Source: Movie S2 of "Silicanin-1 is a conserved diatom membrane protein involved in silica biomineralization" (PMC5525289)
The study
Diatoms are single-celled algae with a silica cell wall made of valves and ring-shaped girdle bands. These parts are formed inside the cell in silica deposition vesicles and then exocytosed. The authors study Sin1, a protein found earlier by proteomics of isolated silica, by tagging it with GFP and filming living cells of Thalassiosira pseudonana.

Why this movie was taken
It adds a DNA dye to the Sin1 imaging, so that Sin1 can be compared with the nucleus through the cell cycle. A live cell in agarose expresses Sin1-GFPC (GFP on the C-terminal end of Sin1, own promoter). Panels, left to right: bright-field (central plane), Sin1-GFPC (green), Hoechst 34580 (DNA dye, magenta), merge of the two fluorescence channels. Fluorescence panels are projections of all z-planes (spinning disc). One frame every 3.8 min; the printed clock runs from -117.8 to 258.4 min, with zero at a reference frame chosen by the authors. Scale bar 2 µm.

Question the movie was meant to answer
How do the Sin1-GFP and Hoechst signals change over time, and how are their changes related in time and position?

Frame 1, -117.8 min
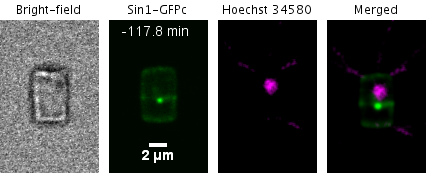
This is a single *Thalassiosira pseudonana* cell in side view, a living protoplast enclosed by a valve at each end, with girdle bands between them. In diatoms generally, the nucleus divides and the cell cleaves across its middle. Each daughter then builds a new valve in a silica deposition vesicle beneath the fresh cleavage membrane and exocytoses it, and girdle bands are added as the cell lengthens. Sin1-GFPC, under its own promoter, reports where and when Sin1 accumulates, and Hoechst times this against nuclear division.

The cell is now undivided and probably in interphase: it has one compact DNA mass, displaced toward one valve. Sin1 faintly outlines the cell, including both ends, consistent with protein in the existing wall or the adjacent plasma membrane. A weak band crosses mid-cell and carries a bright spot just beside the nucleus. With a single nucleus, this band is unlikely to be a new valve; it may be girdle-associated or surface Sin1. The spot is probably an intracellular pool, perhaps a secretory or endosomal compartment, but no organelle marker identifies it.

The Hoechst-positive threads radiating outside the cell are probably chitin fibres, which this species extrudes through valve pores, rather than DNA. They should not be read as part of the nuclear signal.

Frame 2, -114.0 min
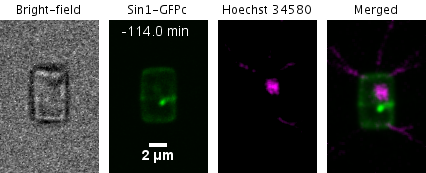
The mobile pool of Sin1 is rearranging inside a cell that has not begun nuclear division. In under four minutes, the compact spot beside the nucleus has shifted slightly and become a short streak, reaching toward the cell's side wall along one half of the mid-cell band. Remodelling this fast fits movement of existing protein within membrane compartments better than new synthesis, which strengthens the idea that the spot is an intracellular pool. It could be a compartment stretching into a tubule, or several vesicles lined up near the cell surface. Because this is a projection through the cell, the streak may lie above or below the band rather than join it, so delivery to the girdle region is only a guess.

The DNA remains one mass near the same valve, and the slight change in its outline is too small to indicate condensation. The rearrangement therefore occurs without visible mitosis or cleavage, and a one-sided streak is not evidence of a forming valve.

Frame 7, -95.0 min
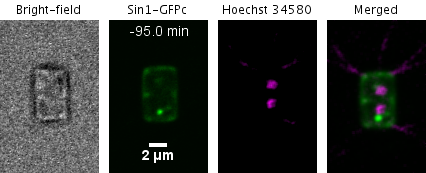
The cell has gone through mitosis, with chromosome separation completed between two successive frames. Until -102.6 min the DNA stays one mass near its valve. By -98.8 min it has moved to mid-cell and widened across the long axis, as expected of chromosomes gathered at a metaphase plate. At -95.0 min there are two compact masses about 2 µm apart along that axis, so a spindle probably pulled each set toward its own valve. The starting cell was therefore close to division, not in mid-interphase.

The bright Sin1 pool does not divide with the DNA. Its streak retracts, and the spot moves ahead of one daughter set toward the valve, perhaps carried with a membrane compartment near the spindle pole. The mid-cell band fades while the outline persists and brightens slightly. That argues against Sin1 fixed in a girdle band, and would fit a last girdle band vesicle of the mother emptying onto the surface. Faint Sin1 patches now flank the plane between the DNA masses. They may mark early cleavage, but neither a furrow nor a new valve is visible.

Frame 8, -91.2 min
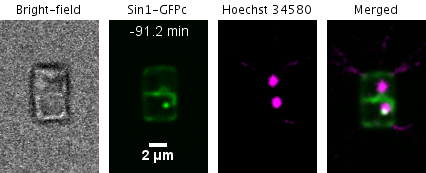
Sin1 is now concentrating between the daughter nuclei, right after chromosome separation and most likely as the cell cleaves. Within one frame interval, the faint lateral patches give way to a continuous Sin1 band between the two DNA masses, supporting the earlier guess that they marked the division site. Bright-field also hints at a boundary there. The side-wall outline of one half loses about a third of its Sin1 in the same interval, so surface protein may be feeding the band. Such speed favours redistribution of existing Sin1, probably by membrane traffic to the cleavage membrane. Nascent valve vesicles could contribute, but two valves are not resolved, and a projected ring could look like a complete partition.

The band bulges toward one nucleus and hooks along the side wall past the other, so it probably includes membranes still in transit. The bright spot persists but moves back from the valve side to overlap its daughter DNA in projection, so it has not simply emptied into the band.

Both DNA masses are rounder, brighter and slightly farther apart, consistent with telophase; the stronger Hoechst signal may reflect compaction or dye access rather than more DNA.

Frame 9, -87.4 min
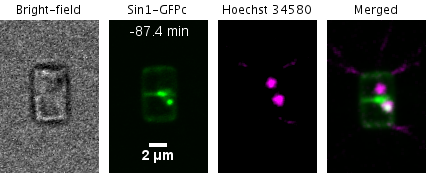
The daughter nuclei have stopped separating and are moving back toward the division plane, while Sin1 gathers there. The gap between the two DNA masses shrinks from about 2.4 to 2.1 µm, and both lie nearer the band. In other diatoms, nuclei return to the cleavage plane after mitosis, probably along microtubules, and sit close to the forming valves; this may be the start of that return.

Sin1 has left the hook along the side wall, and the bulging band has straightened into a thin line with a bright, short central segment between the nuclei. That supports the idea that the hook was membrane in transit. The segment could be vesicles collecting at the cleavage membrane, the start of a silica deposition vesicle, or a second mobile pool for the other daughter. It is still one structure, and no valve is resolved.

The original bright spot shifts toward the side wall and division plane with its nucleus, which suggests the two are physically linked.

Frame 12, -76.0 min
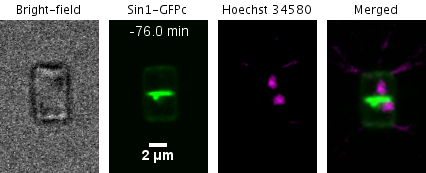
The cell is now massing Sin1 into a plate between the daughter nuclei, probably the start of valve formation. The mobile spot vanishes as a separate body by -83.6 min, when Sin1 brightens at the nearby end of the division plane, so its pool has most likely been delivered there. The cell surface appears to be a second source: since -95.0 min the side-wall outline has lost about half its Sin1 and the end walls about a third, although bleaching could share in this. The bright zone spreads until it crosses most of the cell's width, about 2.8 µm, stopping short of the side walls. That fits silica deposition vesicles expanding beneath the cleavage membranes better than Sin1 coating a whole membrane, though two sister valves remain unresolved and silica itself is not labelled. The bump on one daughter's side, which shifts away from that daughter's nucleus, may be a compartment still feeding the plate.

Both DNA masses become dimmer and more irregular, consistent with chromatin decondensing after mitosis. Their spacing narrows only briefly and returns to about 2.1 µm, so the nuclear return I suggested earlier has not continued.

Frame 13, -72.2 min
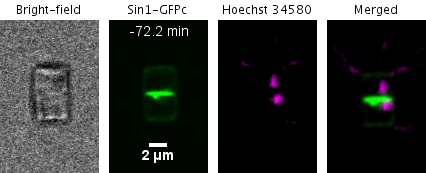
The daughter cells are holding and slightly consolidating the Sin1 plate. Its bump toward one daughter is smaller, while the plate stays bright and reaches a little closer to the side walls. This fits the bump's compartment emptying into growing silica deposition vesicles, although a compartment flattening against the plate or turning in projection would look the same. The rapid gathering of Sin1 has given way to slower change, as expected if most of the mobile pool has already arrived.

The two DNA masses keep their positions on either side of the plate, about 2 µm apart, with only small changes in outline. Sin1 is therefore still being rearranged after nuclear separation has finished, without further nuclear movement. The faint Sin1 outline of the parent cell persists, and the plate is not yet resolved into two sister valves.

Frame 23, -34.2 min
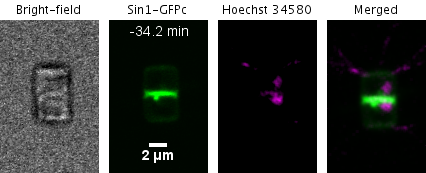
The daughter cells are in a slow phase of what is probably valve building. Over 38 min the Sin1 plate widens by only about 0.5 µm, until it reaches both side walls, whereas most of its earlier spread took minutes. Sin1 is still arriving, though: the plate's total signal rises by roughly a fifth while the end-wall outline keeps fading. This fits silica deposition vesicles expanding to the rim of the new valves, although Sin1 on the cleavage membrane would look similar. The small bump persists, so my suggestion that it was emptying into the plate now looks wrong; it may be a lasting compartment or a fold.

In bright-field, a curved boundary emerges at mid-cell from about -60.8 min and becomes clearer, consistent with separated protoplasts and perhaps thickening silica. Sister valves remain unresolved.

The daughter nuclei stay about 2 µm apart, so plate growth is uncoupled from nuclear movement. From about -45.6 min, a faint Hoechst streak extends sideways from one nucleus along the plate; plastid DNA or new chitin is possible, but its identity is unclear.

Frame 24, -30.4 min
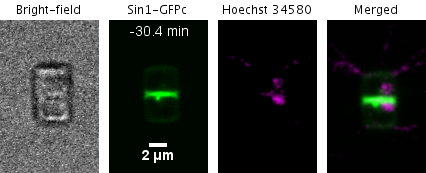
The daughter cells hold the Sin1 plate essentially unchanged over this interval, still spanning from side wall to side wall. Sin1 delivery has become too slow to see in under four minutes, which does not mean that it has stopped, and silica could be depositing unseen, since nothing here labels it. The bump is slightly narrower but stays attached at about the same place, as a lasting compartment or fold would, and one frame cannot show that it is emptying.

The two nuclei keep their positions on either side of the plate, so the plate's stability and nuclear spacing give no sign of a new cell-cycle step. The sideways Hoechst streak is still present but looks shorter and patchier, a change too small to identify it.

The mid-cell boundary in bright-field looks flatter and more broken but has not lost contrast. Small focus changes or moving cell contents could reshape it this much, so this frame neither supports nor weakens silica thickening.

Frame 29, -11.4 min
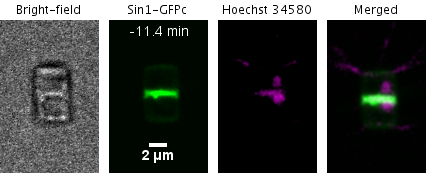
The daughter cells are probably maturing the new wall at the division plane. In bright-field, the mid-cell boundary becomes a sharp, continuous line by about -19 min and stays sharp, with its ends turning along the side walls, one toward each daughter. Silica accumulating in the new valves would raise refractive contrast like this, as would protoplasts pulling apart, and the turned ends could be valve rims or protoplast corners.

Sin1 is still being added meanwhile. The plate spans the cell as before, with a slightly shallower bump, but its signal rises by nearly a tenth, mostly as thickening toward one side, and the cell outline remains very faint. The plate therefore grows slowly while the optical boundary sharpens, as expected if Sin1 joins silica deposition vesicles that are still filling in, rather than all arriving first. Sister valves remain unresolved.

The daughter nuclei stay about 2 µm apart, while the Hoechst streak lengthens along the plate beside them. This alignment makes new chitin or dye held in the forming wall somewhat likelier than plastid DNA, though GFP bleed-through is not excluded.

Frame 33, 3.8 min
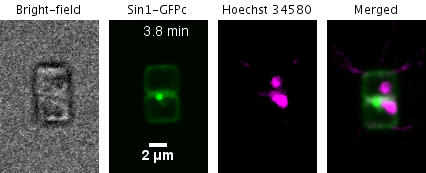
The daughter cells have probably exocytosed their new valves. The Sin1 plate is still gaining signal up to 0.0 min; then within one 3.8 min interval it collapses to a weak mid-cell band while Sin1 doubles around both daughters. The far end walls, which had faded by more than half as the plate was built, jump back to about their level before division. Bleaching cannot explain that, and an unchanged background argues against display rescaling. In other *T. pseudonana* cells the inner silica deposition vesicle membrane becomes the new plasma membrane at valve exocytosis [PMC9886994], which would let Sin1 spread over the cell surface. Much of the tagged pool was therefore probably mobile rather than locked in silica.

A bright Sin1 spot remains where the bump was, which suggests a separate compartment. Retrieved membrane collecting there is possible but less likely, since no endocytic retrieval was found around exocytosis in that study.

Hoechst brightens about threefold in one nucleus at 0.0 min, before the plate is lost, and about twofold in the other at 3.8 min, while the threads outside the cell do not brighten. DNA cannot double that fast, so altered dye uptake or chromatin is likelier. The bright-field midline blurs as the protoplasts rearrange. The Hoechst streak outlasts the Sin1 plate, making GFP bleed-through unlikely.

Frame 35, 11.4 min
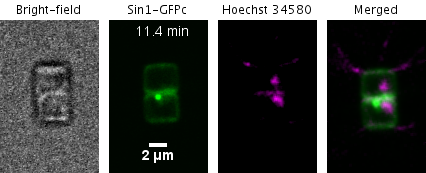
The daughter cells are settling into their post-exocytosis state. Sin1 stays spread around both cell outlines and the plate does not reassemble, so its redistribution was a single rapid step that has held for at least 7.6 min, as expected if silica deposition vesicle membrane joined the cell surface. The remaining mid-cell band probably comes from the two facing daughter surfaces. The bright Sin1 spot stays beside it in one daughter without visibly growing, which gives little support for ongoing membrane retrieval into it.

The Hoechst surge reverses: one nucleus is much dimmer by 7.6 min, and the other falls over both intervals. This confirms that it was not DNA synthesis. A brief rise in dye entry around exocytosis, followed by dye loss, would explain it, but chromatin or focal changes remain possible.

Both nuclei keep their spacing, and the Hoechst streak persists between them. A curved bright-field boundary reappears across mid-cell, consistent with separate protoplasts and new valves, although sister valves remain unresolved.

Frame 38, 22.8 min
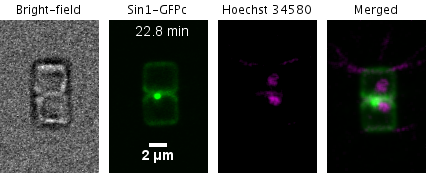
The daughter cells are now pulling apart as two rounded protoplasts. Between 15.2 and 19.0 min the single Sin1 band at mid-cell opens into two curved outlines that touch in the middle and diverge toward the side walls. Bright-field shows inward-turned corners and a side notch at the same time. This is the first time the facing daughter surfaces are partly resolved, supporting my reading that the band was two apposed surfaces. The pair also lengthens by about 0.5 µm, half of it in that step and the rest in the frames on either side. Such a quick gain soon after Sin1 left the plate suggests that released valves let water-driven expansion slide the old girdle apart; neither expansion nor sliding is shown directly.

The bright Sin1 spot persists close to where the daughters meet. In projection it can no longer be assigned to one daughter, so it may be an intracellular compartment or material held between them.

The nuclei dim further but barely move, so separation reshapes the cell surfaces more than it shifts the nuclei. The Hoechst streak between them is fainter and shorter.

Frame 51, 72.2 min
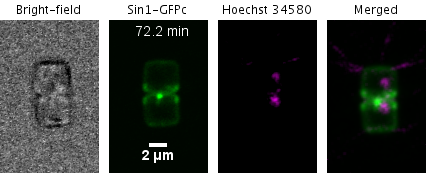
The two daughters are gathering Sin1 again, now near the rims of their facing ends. Spots brighten at some rims from about 38 min; by 53-57 min there is one at each side wall in both daughters, and all strengthen through 72.2 min. The far end walls fade by about a fifth over the same time, as if surface Sin1 were being drawn to the rims, though bleaching could contribute. In projection, a hoop around each cell would look like such paired patches. In diatoms, girdle bands follow the new valve, so these may be girdle band silica deposition vesicles. Membrane retrieved from the surface, or vesicles collecting at the rims, would look similar, and no ring or silica is resolved.

The central Sin1 spot dims and shrinks as the patches grow, so it may supply them, but no transfer is visible.

The daughters keep separating slowly: the pair lengthens by about 0.3 µm and the nuclei move from roughly 2.0 to 2.6 µm apart. Both DNA masses stay single, so this gathering of Sin1, unlike the valve plate, occurs without mitosis. The Hoechst streak has nearly gone. Bright-field contrast at mid-cell fades late, possibly with focus.

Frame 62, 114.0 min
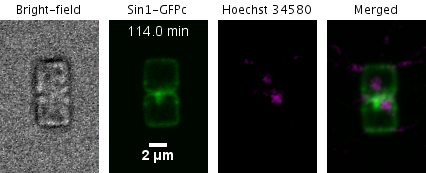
The daughter cells have probably released the structures that held Sin1 at their rims, most simply their first girdle bands. The patches are still strong at 83.6 min. By 87.4 min those of one daughter and one of its sister's are lost or dispersing, and the last has blurred into the facing end; by 91.2 min all are gone and the outlines brighten. This resembles the valve plate's collapse on a smaller scale, as expected if silica deposition vesicles fused with the cell surface. Disassembly of vesicle clusters would look similar, and no silica is labelled.

Both nuclei brighten two- to threefold in Hoechst at 87.4 min, then fall back, echoing the surge around valve release. Threads outside the cell brighten too, so part of this rise may be optical. Neither nucleus divides, but one moves sideways by about 1 µm.

The central Sin1 spot outlasts the patches, so it was not simply used up supplying them. By 91.2 min it sends a stalk tipped with a bead into one daughter, and a stalk remains at 114.0 min, which favours an intracellular compartment there. Weak rim signal at 114.0 min is too faint to call a second girdle band.

The pair stops lengthening before the release, then gains about 0.3 µm after 91.2 min, as if a new band let the wall extend. The Hoechst streak is visible again.

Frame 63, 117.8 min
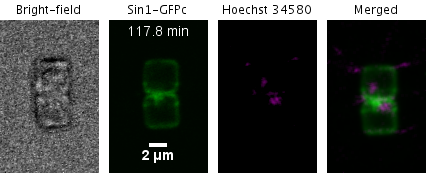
The daughter cells stay in a quiet phase after the loss of the rim patches, while only the central Sin1 compartment changes shape. Its stalk into one daughter, present in most frames for over 20 min, becomes less distinct, and the bright spot spreads into a broader, more diffuse patch along the facing ends. Such fast reshaping suits a dynamic membrane compartment, although turning or spreading in projection would look similar. Neither the stalk nor its loss shows which way membrane is moving.

Sin1 still outlines both cells. Faint spots at the rims are no stronger than before, so a second round of girdle band formation is still not evident.

Both nuclei remain single and close to their previous positions, with a dimmer Hoechst signal, which fits continued interphase. Bright-field shows a new dark curve inside one daughter, probably plastids or other contents moving through the focal plane; Sin1 shows no matching boundary, so this is unlikely to be a new wall.

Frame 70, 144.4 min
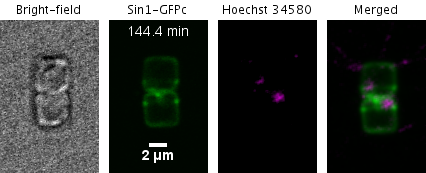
The daughter cells are gathering Sin1 at their rims a second time, probably to build another girdle band. Paired spots at the side walls become distinct in one daughter by about 125 min and in the other by about 137 min. At 144.4 min both pairs persist, stronger in the first daughter. This repeats the earlier pattern about half an hour after that set vanished, favouring successive rounds of silica deposition vesicle formation. Local membrane recycling remains possible, and neither silica nor a complete ring is resolved. The faint spots I discounted at 117.8 min were probably the start of this round.

The central Sin1 compartment briefly concentrates into a bright dot at 133.0 min, then weakens, without showing transfer to the rims.

Both nuclei stay single but lie farther apart sideways. One becomes brighter and more compact; without division, this could reflect dye access or chromatin organisation. Bright-field shows two more distinct rounded protoplasts, though the pair lengthens by under 0.2 µm.

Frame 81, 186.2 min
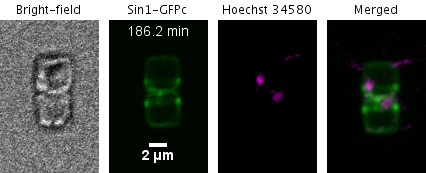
The daughter cells are holding Sin1 at their rims instead of releasing it. The paired side-wall patches persist in both daughters throughout these 42 min, becoming more prominent and staying stronger in one daughter. They keep their places and show no collapse onto the surface, as expected of ring-shaped silica deposition vesicles building girdle bands. The first set lasted roughly 35-50 min, whereas this one has lasted about an hour. A slower band would explain that, as would successive bands made at the same site without a visible gap, or a stable membrane domain that never forms silica. My idea of discrete, repeated rounds is therefore less secure.

The central Sin1 compartment keeps shifting and brightens briefly at 171.0 min, but shows no net transfer to the rims. The far end wall fades slightly in one daughter and not in the other, which fits uneven retrieval better than bleaching.

Both nuclei stay single and nearly stationary. One brightens and stays compact from about 152 min, peaking near 171-179 min before dimming slightly. This slow rise comes with no Sin1 release, and its reversal argues against DNA replication. The pair, about 7.9 µm long, barely lengthens, so no growth burst accompanies the patches.

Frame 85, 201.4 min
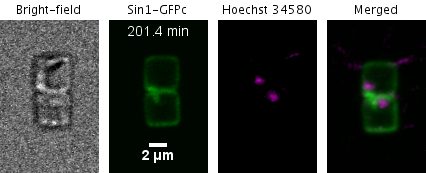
The daughter cells release the Sin1 held at their rims, one after the other, probably by exocytosing another girdle band. One daughter loses one patch by 190.0 min while the other smears into a bright stretch along its side wall, as if Sin1 were spreading over the surface; her sister still keeps both. By 193.8 min the sister's are gone too. In each cell the surface outline brightens afterwards and the far end wall gains signal, which bleaching cannot do. This repeats the valve plate's collapse on a smaller scale and fits silica deposition vesicle membrane joining the plasma membrane. It also restores the idea of discrete rounds that I had doubted, although silica itself is still unlabelled.

The stagger, a single frame, suggests that the daughters are no longer exactly in step. The central Sin1 compartment survives and again extends a stalk into one daughter.

Each nucleus brightens about 1.6-fold in the frame of its own cell's release, then dims, as near the two earlier releases. Brief dye entry could explain this, but one nucleus also brightened slowly before this release, so the link is not exclusive. Neither nucleus divides. The pair has not yet lengthened.

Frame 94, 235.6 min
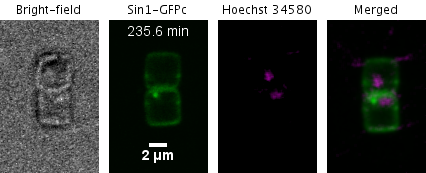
The daughter cells are probably starting a third round of girdle band formation. Sin1 first stays spread over both surfaces. Faint paired spots then appear at the side walls by about 231.8 min and are clearer at 235.6 min, more so in the daughter without the central compartment. This comes roughly 40 min after the last release, a gap similar to the previous one, which supports repeated silica deposition vesicle cycles. The signal is still weak, so local membrane recycling remains possible. The far end walls change little, so any retrieval of surface Sin1 is still small.

The central compartment's stalk shortens and its Sin1 gathers into a compact dot inside the other daughter, supporting an intracellular location there.

After about 216.6 min, one nucleus moves about 1 µm from the side wall toward its cell's axis, while plastid-like contents rearrange around it in bright-field. Both DNA masses become more irregular, but neither divides. The pair, which had held its length for over an hour while Sin1 sat at the rims, now lengthens by about 0.3 µm from about 210 min. Growth again following a release is as expected if each new girdle band lets the wall extend.

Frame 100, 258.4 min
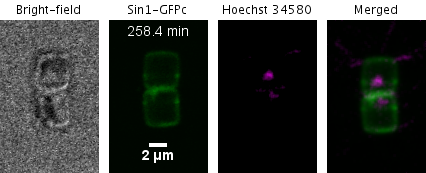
The daughter cells keep Sin1 at their rims without releasing it, so this third, probable girdle band round is still unfinished when the movie ends. The paired side-wall spots stay in place throughout, clearest in the daughter without the central compartment; in its sister, only one side is distinct. They remain small and do not collapse onto the surface, as expected of early silica deposition vesicles, though a lasting membrane domain would look the same. The pair gains another 0.2 µm, so extension from the last release probably continues into this round.

The central Sin1 compartment loses its compact dot by about 247 min, leaving diffuse signal along the facing ends. It may have dispersed or fused with nearby membrane, but the rims gain no matching signal, so supply to them remains unsupported.

Both nuclei stay single and about as far apart along the cell axis. One dims and fragments in outline while the other stays bright and compact, so Hoechst brightness also drifts in one nucleus alone, with no Sin1 release, and cannot by itself report wall exocytosis. A dark band, probably a plastid, moves inward from one daughter's side wall, with no Sin1 boundary to suggest cleavage.

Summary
The diatom cell reuses a mobile pool of Sin1, probably in successive silica deposition vesicles. Before division, Sin1 outlined the cell and filled a bright spot near the single nucleus. The DNA moved to mid-cell at -98.8 min and had separated by -95.0 min. Sin1 formed a band between the daughter nuclei at -91.2 min and a dense plate by -76.0 min; the plate reached both side walls by -34.2 min and gained Sin1 slowly until 0.0 min, while the outline lost more than half of its signal. At 3.8 min the plate had collapsed and the outline had recovered, probably because valve exocytosis turned vesicle membrane into cell surface. The daughters' facing surfaces partly separated by about 19 min. Sin1 then gathered at their rims from about 38-57 min, was released by 87.4-91.2 min, gathered again from about 125 min and was released at 190.0-193.8 min. A third gathering, from about 231.8 min, was unfinished at the end. These are probably girdle band rounds, but here silica was unlabelled and sister valves were not resolved. In the same study's companion movie of another cell, the silica dye PDMPO accumulates in the plate and then in the rim zone together with Sin1, which supports this reading.

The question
The movie answers this clearly for the order and position of the signals, but only partly for what they mean. Sin1 and DNA stay largely separate, with some overlap in projection. One DNA mass becomes two (-102.6 to -95.0 min), and within one frame Sin1 bands the plane between them (-91.2 min). The Sin1 plate then persists for over an hour between nuclei about 2 µm apart, and its loss (0.0 to 3.8 min) needs no nuclear division or large movement. Later rim gatherings occur without mitosis. Hoechst rises within about a frame of each of the three Sin1 releases, but also at other times, so its brightness is not a reliable clock. Exocytosis is inferred, and this is one cell.

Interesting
1. Surface Sin1 falls while the plate grows and returns within one frame of its collapse, so Sin1 may cycle between the surface and the vesicles. A spot near the nucleus also disappears as the plate brightens (-83.6 min); another silica vesicle membrane protein of this species, SAP3, marks a similar compartment near dividing nuclei [PMC5647440]. Confidence is moderate for cycling and low for the route. Photoconverting surface Sin1 before mitosis, with Golgi and endosome markers, would test it.

2. Hoechst surges in both nuclei around plate collapse (0.0-3.8 min), and again at 87.4 and 190.0-193.8 min. The membrane may briefly admit dye, or dye efflux may falter. Confidence is low, because slower brightening occurs without release and threads outside the cell also brighten at 87.4 min. An impermeant dye, plus a histone-tagged fluorophore to control for chromatin and focus, would help separate these.

3. The pair lengthens mainly after releases: from 6.5 to 7.2 µm after the plate's, from about 7.3 to 7.9 µm after the first rim release, then not at all for over an hour until after the second (8.4 µm at the end). New wall may permit expansion. The daughters release the second set one frame apart, and the companion cell shows similar staggers. Confidence is moderate for the timing and low for the cause. PDMPO filmed in many sister pairs would show whether each release adds a girdle band.

